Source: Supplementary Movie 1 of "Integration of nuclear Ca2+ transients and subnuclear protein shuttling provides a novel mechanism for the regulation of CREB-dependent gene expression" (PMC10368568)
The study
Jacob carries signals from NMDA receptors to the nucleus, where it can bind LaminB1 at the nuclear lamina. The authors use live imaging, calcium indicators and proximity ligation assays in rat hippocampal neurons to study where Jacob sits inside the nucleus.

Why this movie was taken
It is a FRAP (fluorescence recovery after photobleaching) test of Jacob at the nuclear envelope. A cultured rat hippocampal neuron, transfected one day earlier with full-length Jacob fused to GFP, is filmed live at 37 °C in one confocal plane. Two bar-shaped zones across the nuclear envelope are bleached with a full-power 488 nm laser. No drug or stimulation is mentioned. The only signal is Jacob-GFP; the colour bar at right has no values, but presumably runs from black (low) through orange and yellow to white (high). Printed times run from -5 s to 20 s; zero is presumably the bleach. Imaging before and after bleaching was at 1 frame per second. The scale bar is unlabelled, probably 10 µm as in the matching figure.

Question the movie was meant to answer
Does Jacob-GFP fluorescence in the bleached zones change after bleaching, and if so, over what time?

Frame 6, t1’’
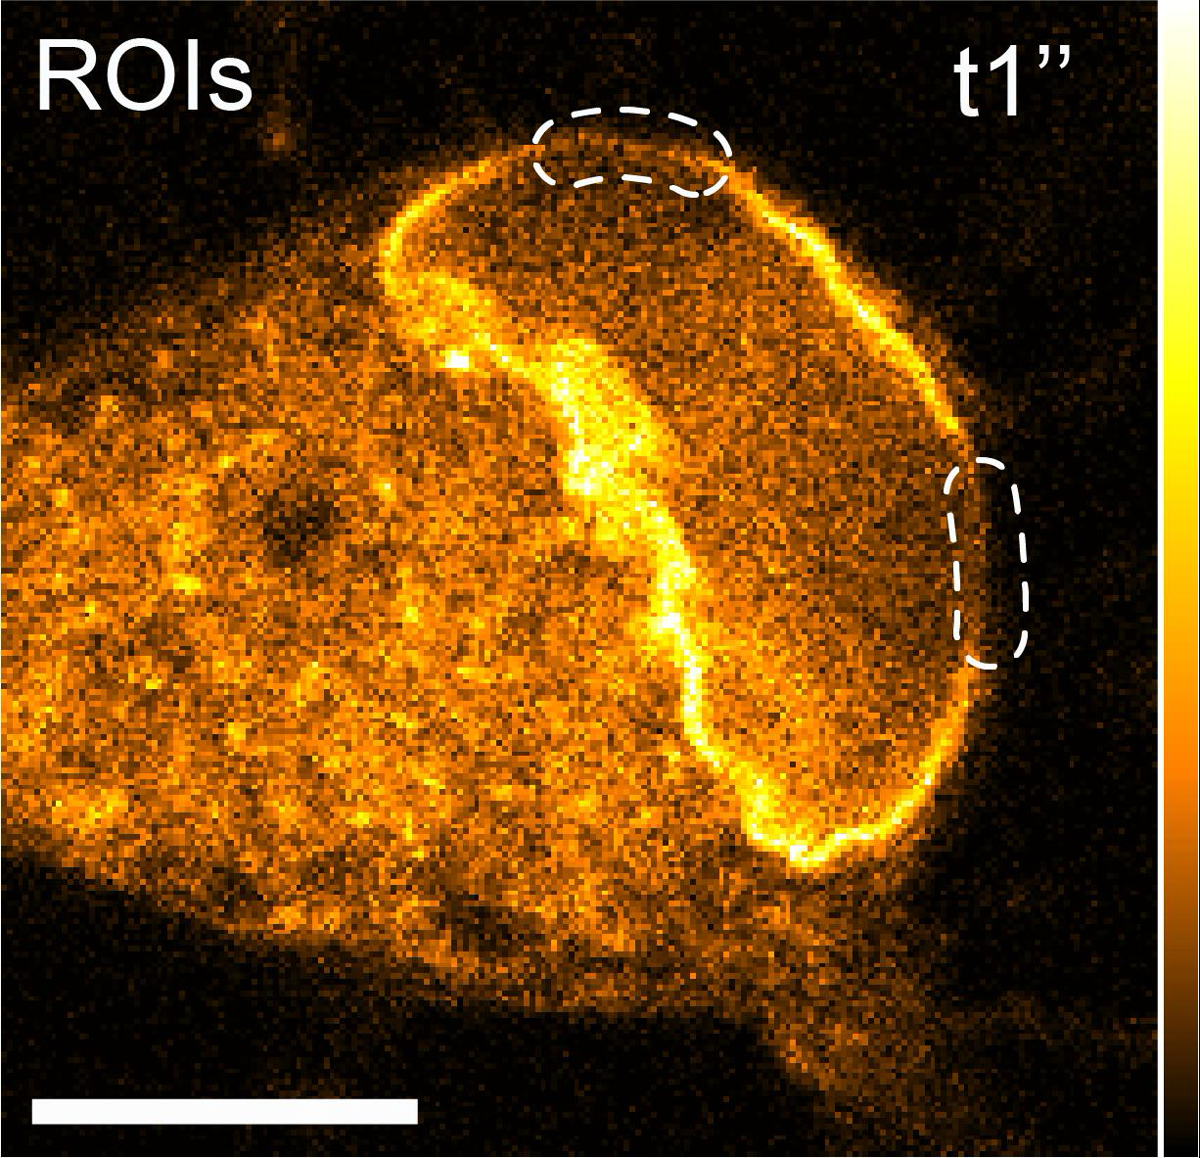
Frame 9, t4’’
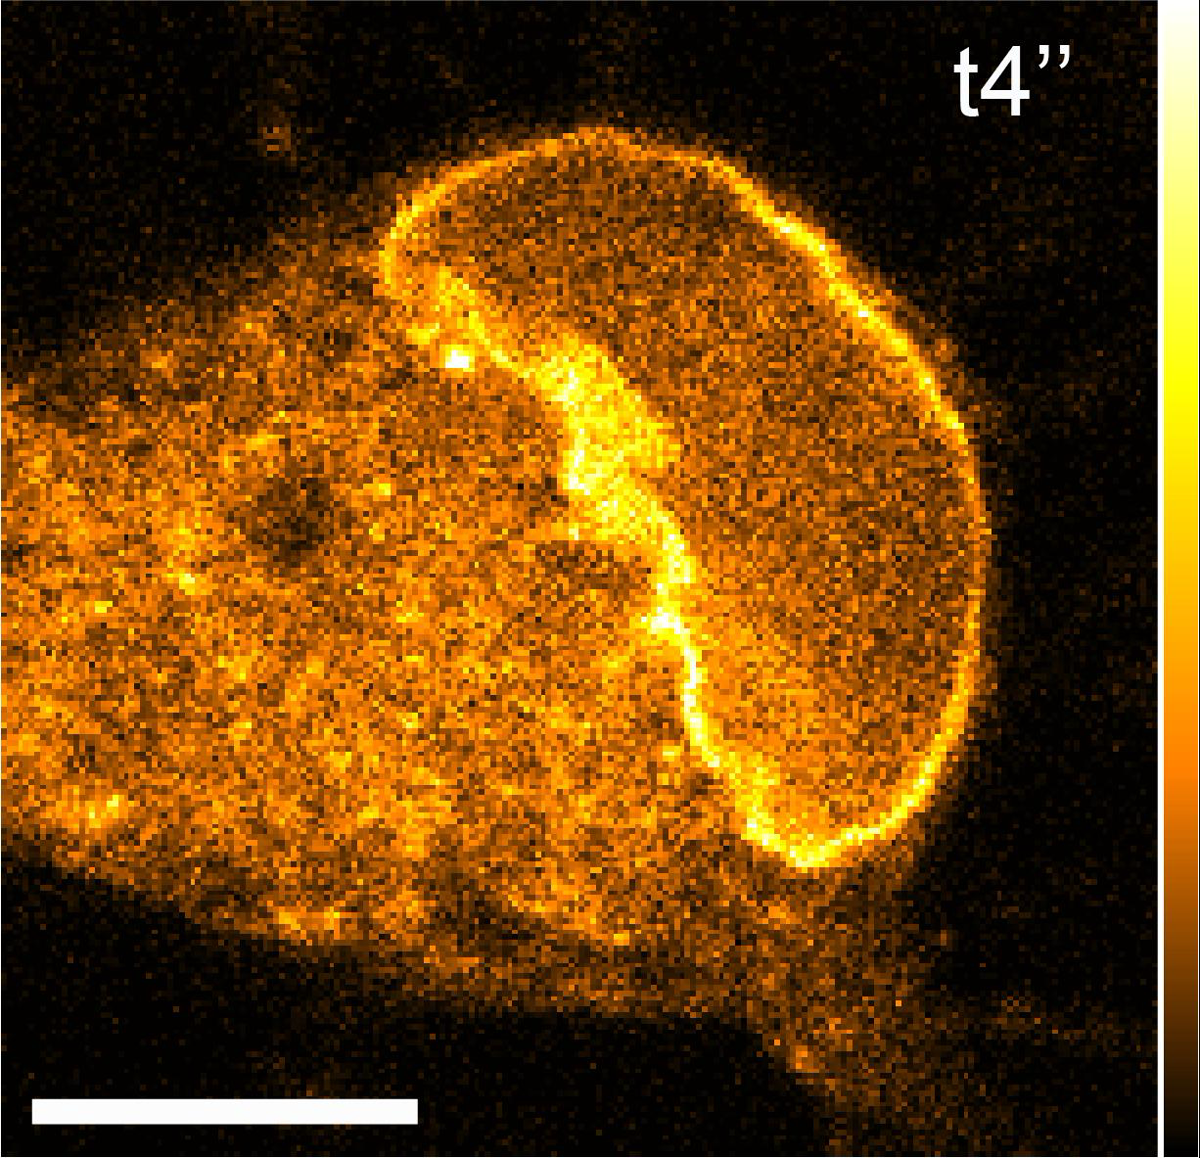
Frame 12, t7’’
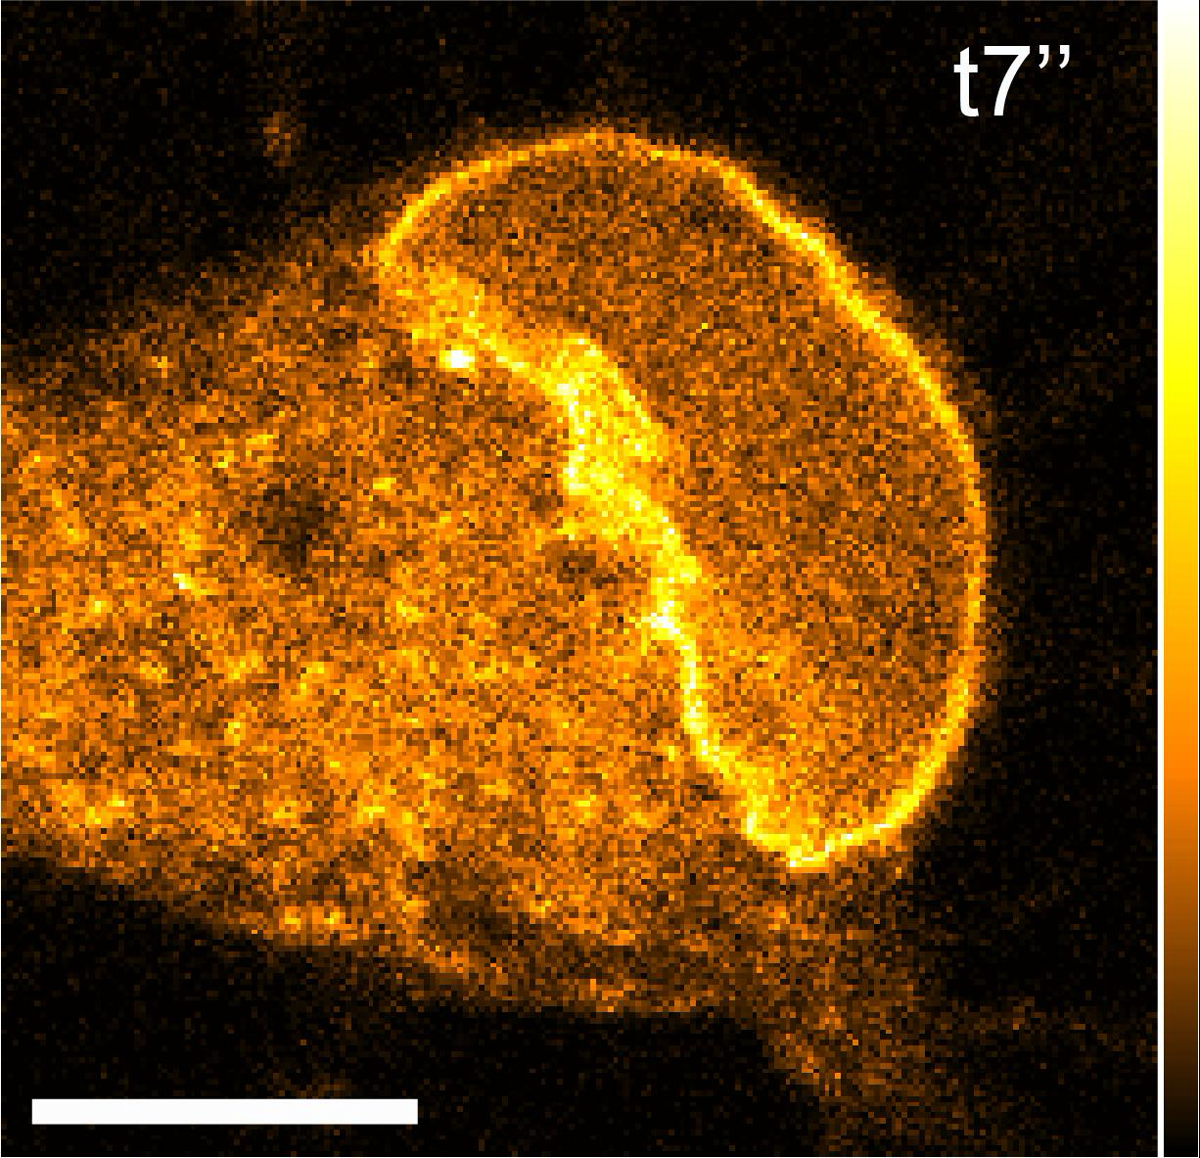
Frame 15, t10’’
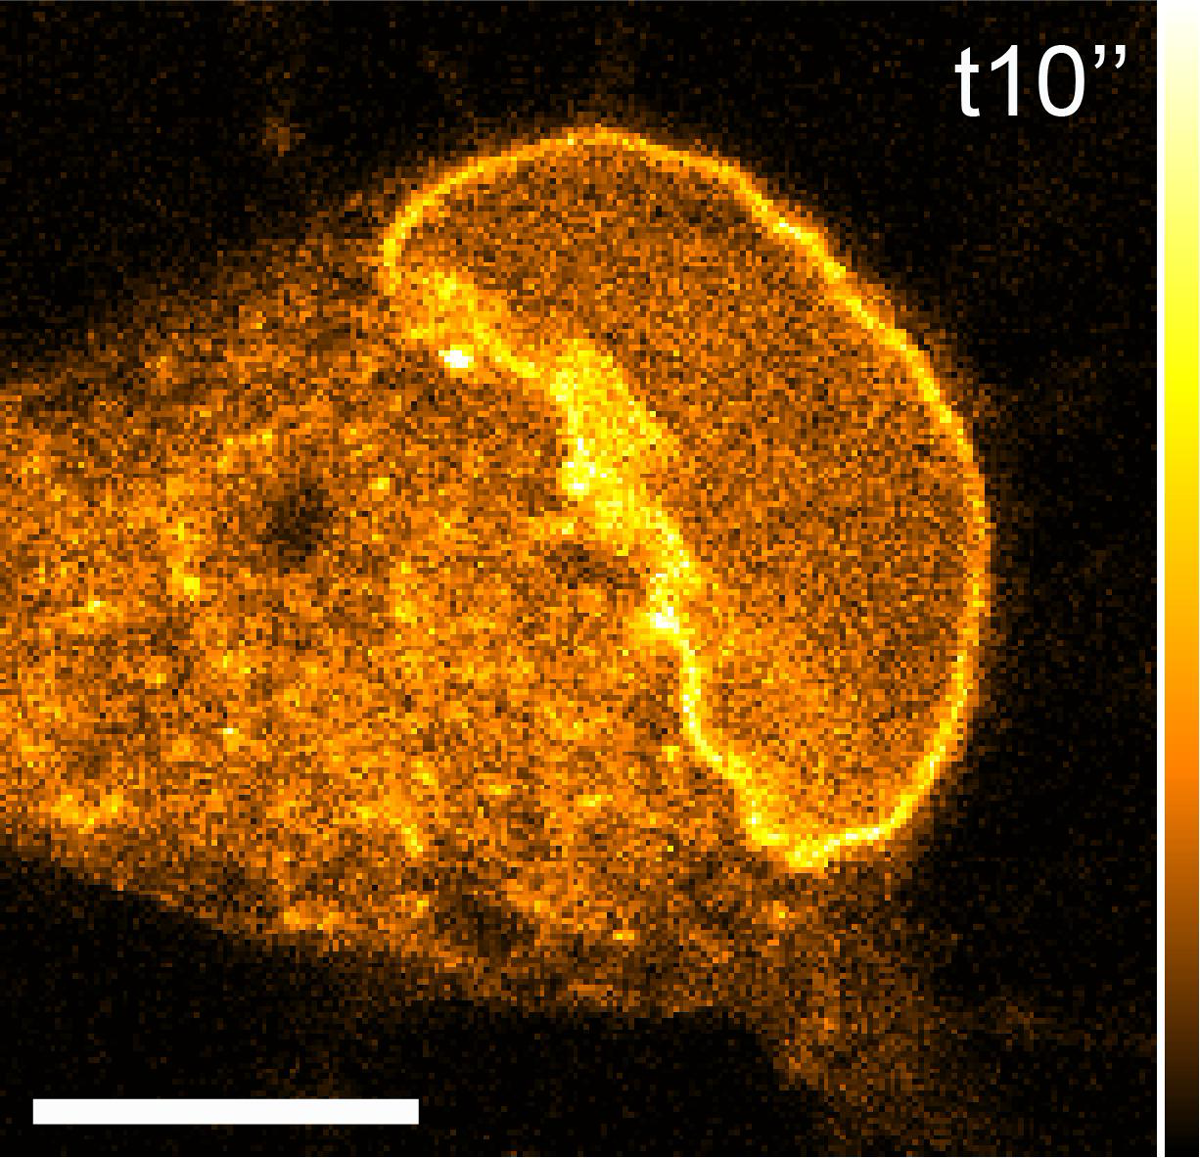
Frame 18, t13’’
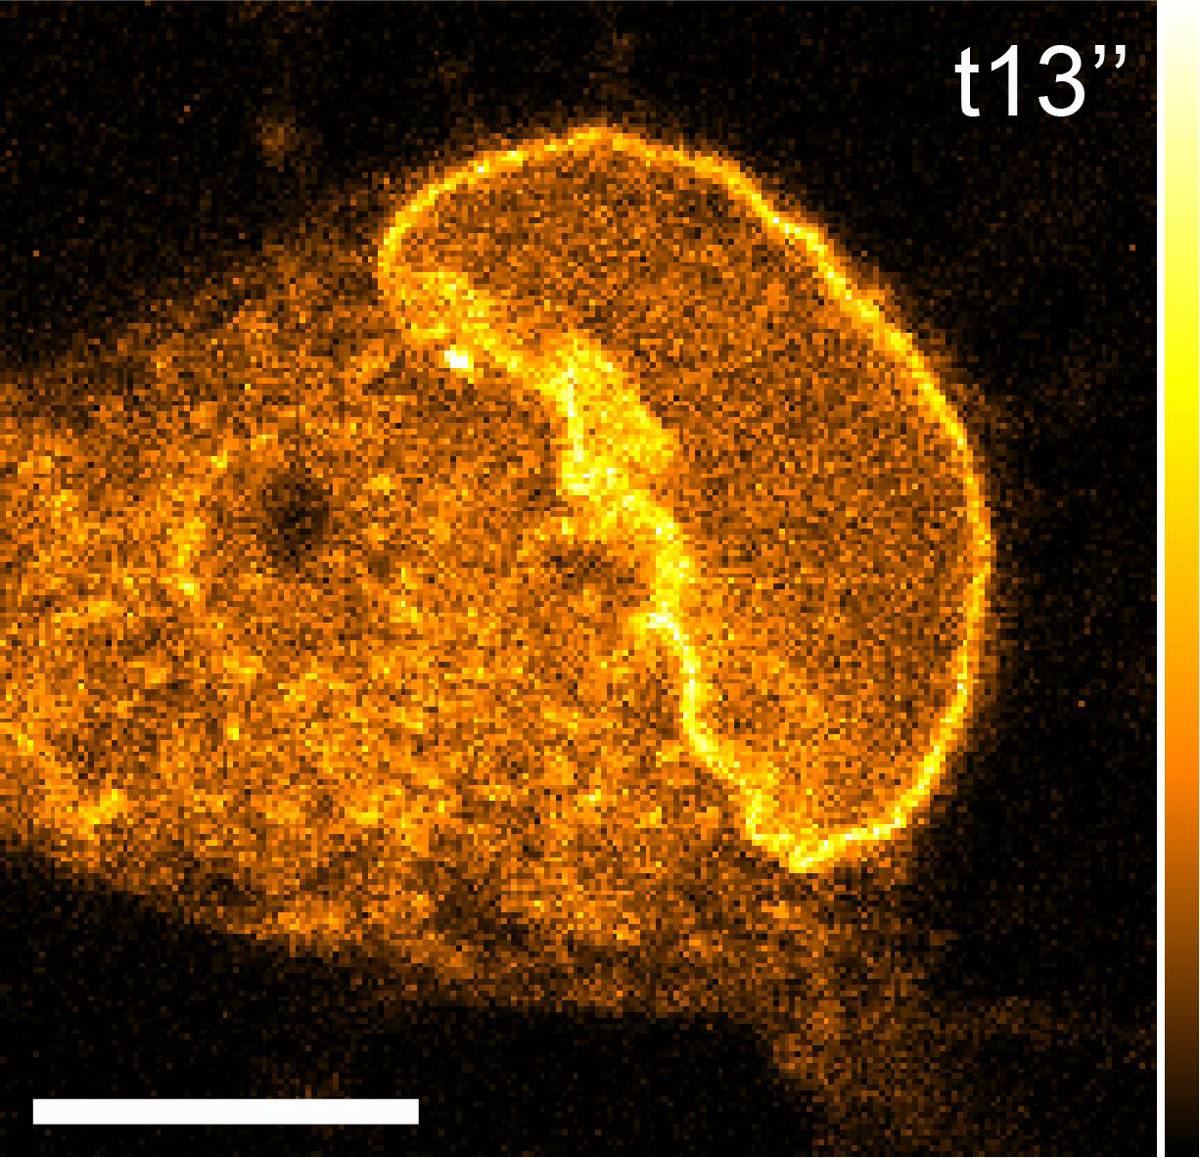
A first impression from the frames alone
Jacob-GFP turns over at the envelope within seconds, with a rim phase that outlasts refilling of the nearby nucleoplasm. Frames: a continuous rim is back across both zones by t2''. By my notes it rises from a little over a fifth of its original brightness at t1'' to about 38% at t4'', 51% at t10'' and about 60% at t18-20''. The nucleoplasm beside the zones stops brightening at about t8-10'', yet the rim keeps rising. Established: lamins in other cells exchange over hours (PMC539277). Inference: Jacob is not built into the lamina but binds and leaves it repeatedly. Early recovery would be limited by supply and later recovery by binding and release. This could let Jacob be enriched at the lamina while staying available to the nucleoplasm.

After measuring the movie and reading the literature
Jacob comes and goes at the nuclear edge
In the one bleached neuron shown, both bleached patches of nuclear edge regain Jacob protein over seconds and keep brightening after the nearby nuclear interior has nearly levelled off; the paper already reports the quick recovery, and unbleached edge regions do not all exchange as fast.

What could not be tested comes first: this is one cell, with no inert GFP, no fixed cell and no non-binding Jacob, so the mechanism and LaminB1 as partner are inferred.

The reader's observation holds in 2 of 2 bleached zones. Rims rise from 0.19 and 0.15 of their original level at 1 s to 0.57 and 0.61 at 20 s, while adjacent nucleoplasm is nearly level after 8-10 s. The late rise survives division by the unbleached rim between the zones, and cytoplasm is flat. Clipping before the bleach makes the percentages approximate.

Binding and release is the best explanation within the zones. A rim that mirrors the local nucleoplasm fits badly; one rate driven by the measured nucleoplasm fits well, giving a dwell of about 4-8 s depending on the model. The bleach lowered nucleoplasm to 0.58, and the rims head for 0.95-1.02 of what the remaining pool predicts. So the 60% level does not require a large fixed fraction there.

Other measurements went against a wider claim. If the whole envelope exchanged alike, unbleached parts should fall to the same relative level. The middle rim, far rim and central band all end above prediction, and the central band fits a rate of only 0.05 per s. The nucleus gains 0.40M units net while the bleached rim gains 0.63M. Supply from out of plane or cytoplasm, or some dark-state recovery, may therefore contribute. 

The nucleoplasm's apparent stop is also less simple than described. Nucleoplasm across the nucleus rises 9-11% at t8-9. The middle rim dips, but the far rim, the central band and both bleached zones do not, so calling it a release event like those in Fig 2 is only a possibility. In Movie 2 such events are unmistakable, with 8 of 8 nucleoplasm peaks matched by rim dips. A smaller shift at the end of the baseline does lower all four rim regions. Separate supply-limited and binding-limited stages are not shown.

The paper already states the core result, with 15 neurons plotted: quick recovery, no stable pool, fast exchange. I looked at Figs 1-6 and the supplementary figure; none plots the neighbouring nucleoplasm. The contrast with lamins is correct, yet most nuclear proteins exchange in seconds and BAF is a known mobile lamina component. What is left is a modest quantitative addition from one cell.

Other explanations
1. Diffusion/supply alone: rejected as sole cause in 2 of 2 zones. About 3%.
2. Sliding along the envelope from zone edges: fails alone (rms 22.1 against 10.7), small share possible. About 5%.
3. Reversible GFP dark states: no control. A net nuclear gain of 0.40M against total gains of about 1.0M leaves room for a share, though the central band's loss (0.85 to 0.73) is not expected from it. About 7% as main cause.
4. Focus or laser drift: cytoplasm flat, unbleached rim lacks the steady rise. About 2%.
5. Import from cytoplasm or from out-of-plane nucleus: could supply the net gain; cytoplasm falls under 2% but is large. About 8% as main cause.
6. Release-and-rebinding episode at t7-10: nucleoplasm rises 9-11% (largest of 12 windows), middle rim dips 7-11% (lowest of 12), but the central band, far rim and both bleached zones do not dip. About 35% that it adds to the late rise; the late slope survives normalisation to the middle rim.

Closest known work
Nearest: PMC10368568 (source, opened): same cell, same recovery and conclusion. Left over: rim compared with adjacent nucleoplasm, and pool-loss correction.
PMC7802242 (opened, passages): Jacob binds LaminB1; inner-membrane association called transient; live imaging every 2 min with leptomycin B; no FRAP passage found.
PMC539277 (opened): GFP-lamin A about 80% immobile, half-time about 140 min; cites lamin B1 >180 min, INM proteins about 1 min, most nuclear proteins a few seconds. It supports the contrast with lamins and makes seconds-scale exchange of a non-lamin ordinary.
PMC2739719, PMC8053085 (opened, passages): BAF is a mobile lamina component, citing Shimi 2004 (not opened); same class, different protein.
PMC5443517 (abstract opening only): Oct-1 released from lamin B1 under stress; no seconds-scale comparison seen.

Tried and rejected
Focus and drift: do not explain it. Supply-only and sliding-only: rejected. A fixed fraction of about 40% in the zones: not needed once pool loss is counted. Uniform, complete exchange over the whole envelope: my first reading; the unbleached rim and central band came out against it, and it is withdrawn. Close gain-loss balance: withdrawn. Release episode: bleached zones -2 to +1%, far rim and central band no dip; the same kind of measurement found 8 of 8 in Movie 2. Movie 2 event decay (tau about 2.5 s, 6 events averaged) not used as an off-rate, as the calcium signal's own decay enters.

